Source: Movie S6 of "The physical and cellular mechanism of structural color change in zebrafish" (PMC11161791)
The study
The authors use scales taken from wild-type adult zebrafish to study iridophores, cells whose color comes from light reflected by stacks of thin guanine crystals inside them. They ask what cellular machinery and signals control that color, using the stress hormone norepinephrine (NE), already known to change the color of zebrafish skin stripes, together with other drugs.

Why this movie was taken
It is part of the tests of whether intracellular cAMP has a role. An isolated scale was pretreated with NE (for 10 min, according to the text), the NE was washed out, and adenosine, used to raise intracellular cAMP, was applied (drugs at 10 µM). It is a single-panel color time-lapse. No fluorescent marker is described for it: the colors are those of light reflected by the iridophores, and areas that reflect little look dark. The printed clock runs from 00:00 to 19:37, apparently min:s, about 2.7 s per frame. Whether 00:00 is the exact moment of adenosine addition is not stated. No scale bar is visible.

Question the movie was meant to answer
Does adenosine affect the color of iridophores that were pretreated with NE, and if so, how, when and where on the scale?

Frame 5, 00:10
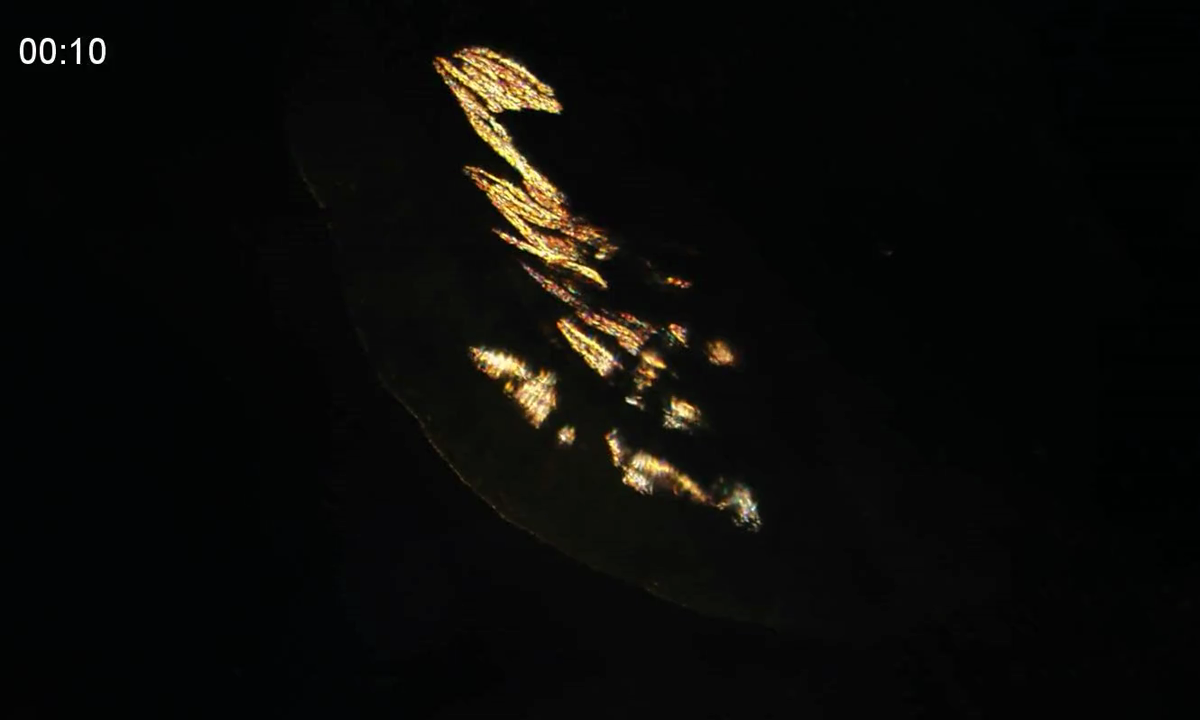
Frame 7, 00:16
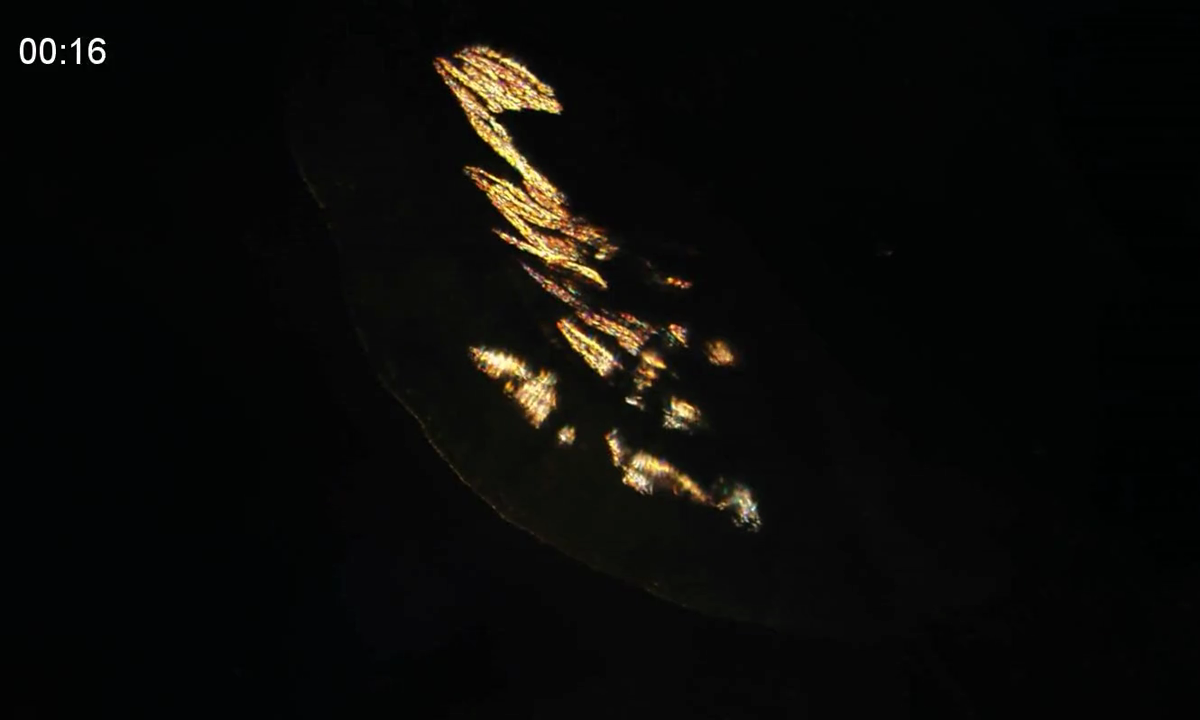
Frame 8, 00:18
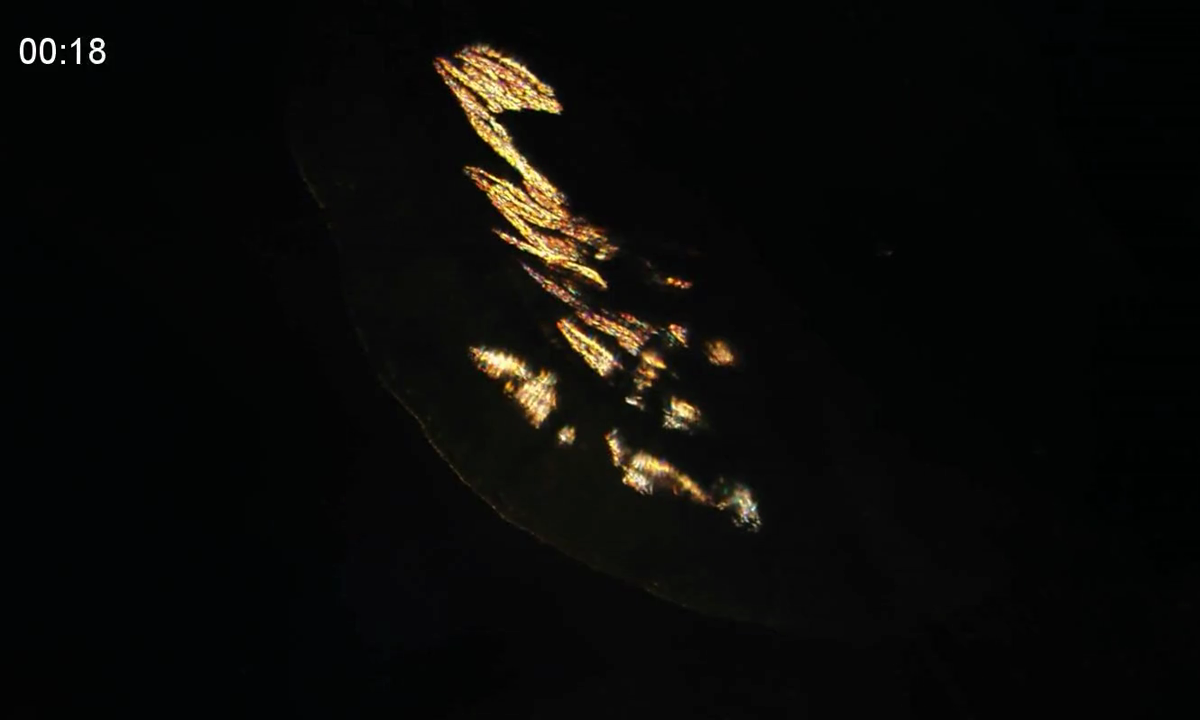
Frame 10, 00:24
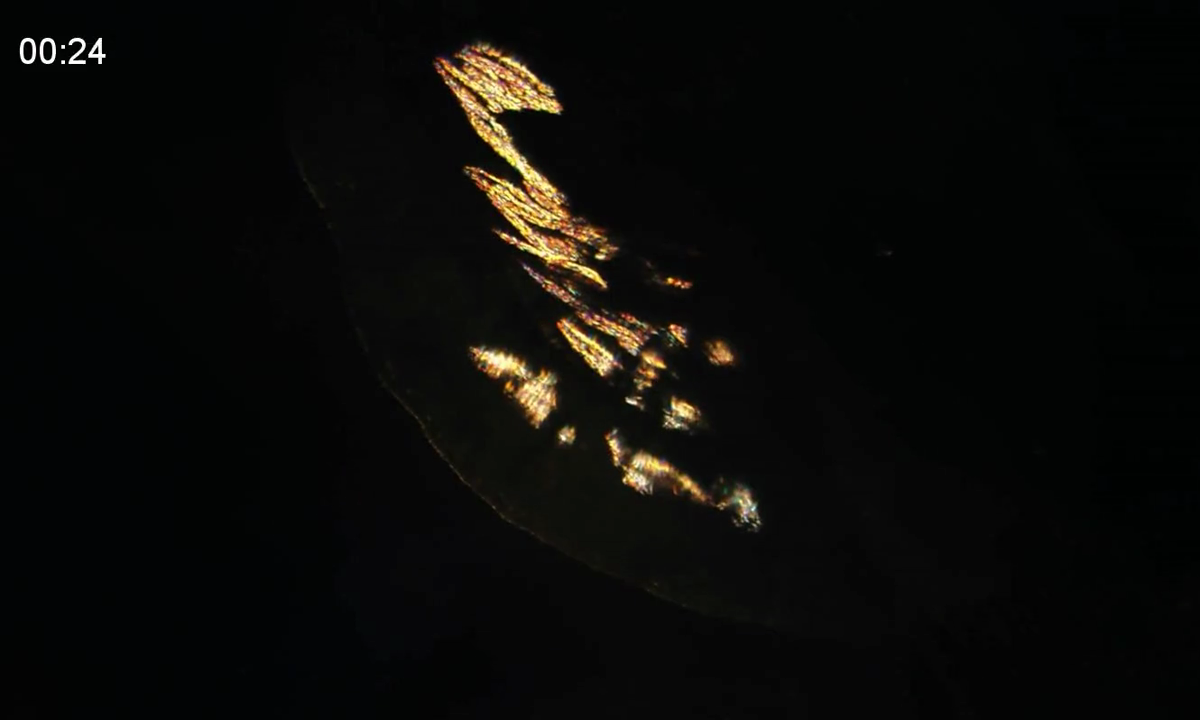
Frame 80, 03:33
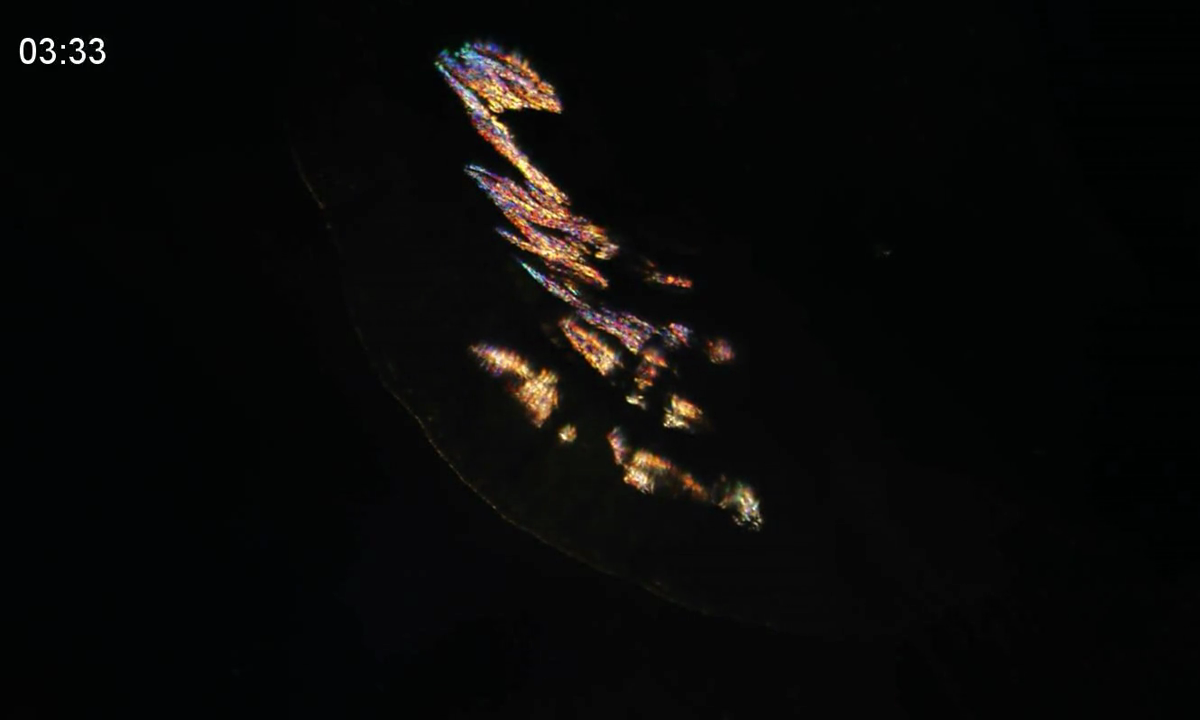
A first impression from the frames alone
Color order suggests one continuous optical-path increase with an order jump, not a peak sliding from yellow to blue. Frames: leading ends go yellow, orange-red, violet, blue, then cyan-green, with green arriving last. Established optics: a single visible peak moving from yellow to blue should cross green before blue. Yellow-red-violet-blue-green is instead the interference-color order for increasing optical path, where one reflection order leaves through red while a higher order enters at violet. Inference: recovery from NE may lengthen the effective optical path, for example by reducing crystal tilt or widening spacing, although the end result is called a blue shift. The notes treat multiple bands as a complication. The new point is that a single direction of geometric change could account for the whole sequence. Mixed stacks in one pixel, or polarization colors if polarizers were used, are alternatives.

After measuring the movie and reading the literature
Fish cells turn blue through red, skipping green
In one movie of one zebrafish scale, patches of stress-yellowed cells that adenosine turned blue nearly all passed through orange, red or violet rather than green, and a few leading tips ended cyan-green; the physical cause is untested.

Zebrafish scale iridophores turn yellow with norepinephrine because, the authors argue, guanine crystals tilt and move apart; adenosine brings blue back. The tests that would settle how (single-stack spectra, tilt during recovery, both drugs in one cell) could not be run. What follows rests on one movie of one scale.

Seen: the return avoids green. Of 9,466 pixels going from yellow to blue, 93.3% pass through red or magenta, as do 99.8% of the 5,525 that never fade to grey. Green hue never exceeds 1% of pixels. The top tip runs yellow, orange, red, violet, blue, cyan, in time and across the cell at one moment. Not everything follows: about 6.7% go by green, pixels ending green or cyan go via red in only 71% of 1,099, a distinct red rise appears in 59%, and few pixels reach cyan.

Mixing yellow and blue can itself look violet, so each pixel was fitted with its own first and last colors at free brightness. Green was missing mid-change in 119 of 157 blocks, in excess in 9 and neither in 29; simulated mixing gave none. Two colors are therefore not enough for most of the field. One peak sliding to blue would give a modeled green fraction of at least 0.58, against 0.23 observed.

Untested: the cause. Growing optical path in simple interference gives this hue order. Against it, published spacing falls from 165 to 120 nm on return; an order jump needs gaps near 270-320 nm and dimming to about a quarter or less, while the median pixel keeps 0.74 of its brightness; and the tips drift slightly backward late in the movie. I put a disordered reflector with a redward-moving dark band at about 40%, asynchronous crystals plus a red component at about 38%. These are not separated by RGB data.

The paper reports blue, red, yellow after NE in 6 of 10 scales and calls red an overshoot. For adenosine it gives yellow to blue and a ratio that omits green. The movie shows red on the way back as well. In S3 the X-ray reversal is about 8% of the forward motion, for one spot; this neither refutes nor confirms overshoot.

The nearest result I opened is a copepod guanine stack whose transmitted light goes blue, purple, red, orange. New here is only the green-skipping return in zebrafish scale iridophores.

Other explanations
1. Asynchronous crystals within a pixel, yellow stacks switching off and blue on, plus a red or violet third component (about 38%, nearly equal). For: modeled two-band exchange has green fraction 0.18-0.28 at crossing, which covers the observed median 0.233; the untreated spectrum keeps a red shoulder; no large dimming needed. Against: the two-color part alone leaves a green deficit in 119 of 157 blocks.
2. One first-order peak sliding yellow -> green -> blue (under 5% as the main visible route). Modeled green fraction at crossing 0.58-0.91. The minority of pixels going by green (about 6.7%) could be this.
3. Fixed illumination and collection selecting differently tilted crystals, edge diffraction, or complementary transmitted light (about 10%). The illumination angle for S6 is not known. Untested.
4. Polarization colors (about 5%). A search for 'polariz' in the paper returned no passage. Untested.
5. Camera response, saturation, drift (under 3%): checks.

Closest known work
Nearest: PMC7010661 (opened), sapphirinid copepod guanine stacks. Transmitted light goes blue, purple, red, orange, achromatic; simulation reproduces blue to achromatic via purple and yellow as spacing shrinks. Same purple/red route without green from one monotone change. Differs: transmitted light, other animal, ~80 nm plates, formalin.
PMC11161791 (opened; source): NE blue -> red -> yellow, the reverse color order, read as overshoot; the adenosine route is not described.
PMC7738553 (passages opened): zebrafish skin stripe iridophores shift ~450 to ~570 nm with NE; endpoints only in what I read.
PMC4366488 (passages opened): chameleon guanine lattice, RGB video, weight moves blue to green to red, a route through green.
PMC4223918 (found, not opened): disorder in animal multilayers.
Neon tetra papers: no open copy found.
Left as new: the red/violet, green-skipping return route in zebrafish scale iridophores under adenosine, in one movie.

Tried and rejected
Smooth blueward slide as the main route: rejected. Pure two-color exchange with free brightness: rejected for most blocks against a noise-matched null. Trough order as proof of direction: weakened by the null, 67% and 59%. Spacing-driven order jump: disfavored, predicted dimming missing in the median pixel. The paper's NE spacing with a real 34-degree tilt gives a 450 nm peak in my model, not yellow, so the published numbers do not fix the route. First crop missed the leading tip; a check replaces it. Crossing time has only weak x/y correlation (0.21, 0.15), so a scale-wide wave toward the free edge is not shown; the lead was seen at the top tip.

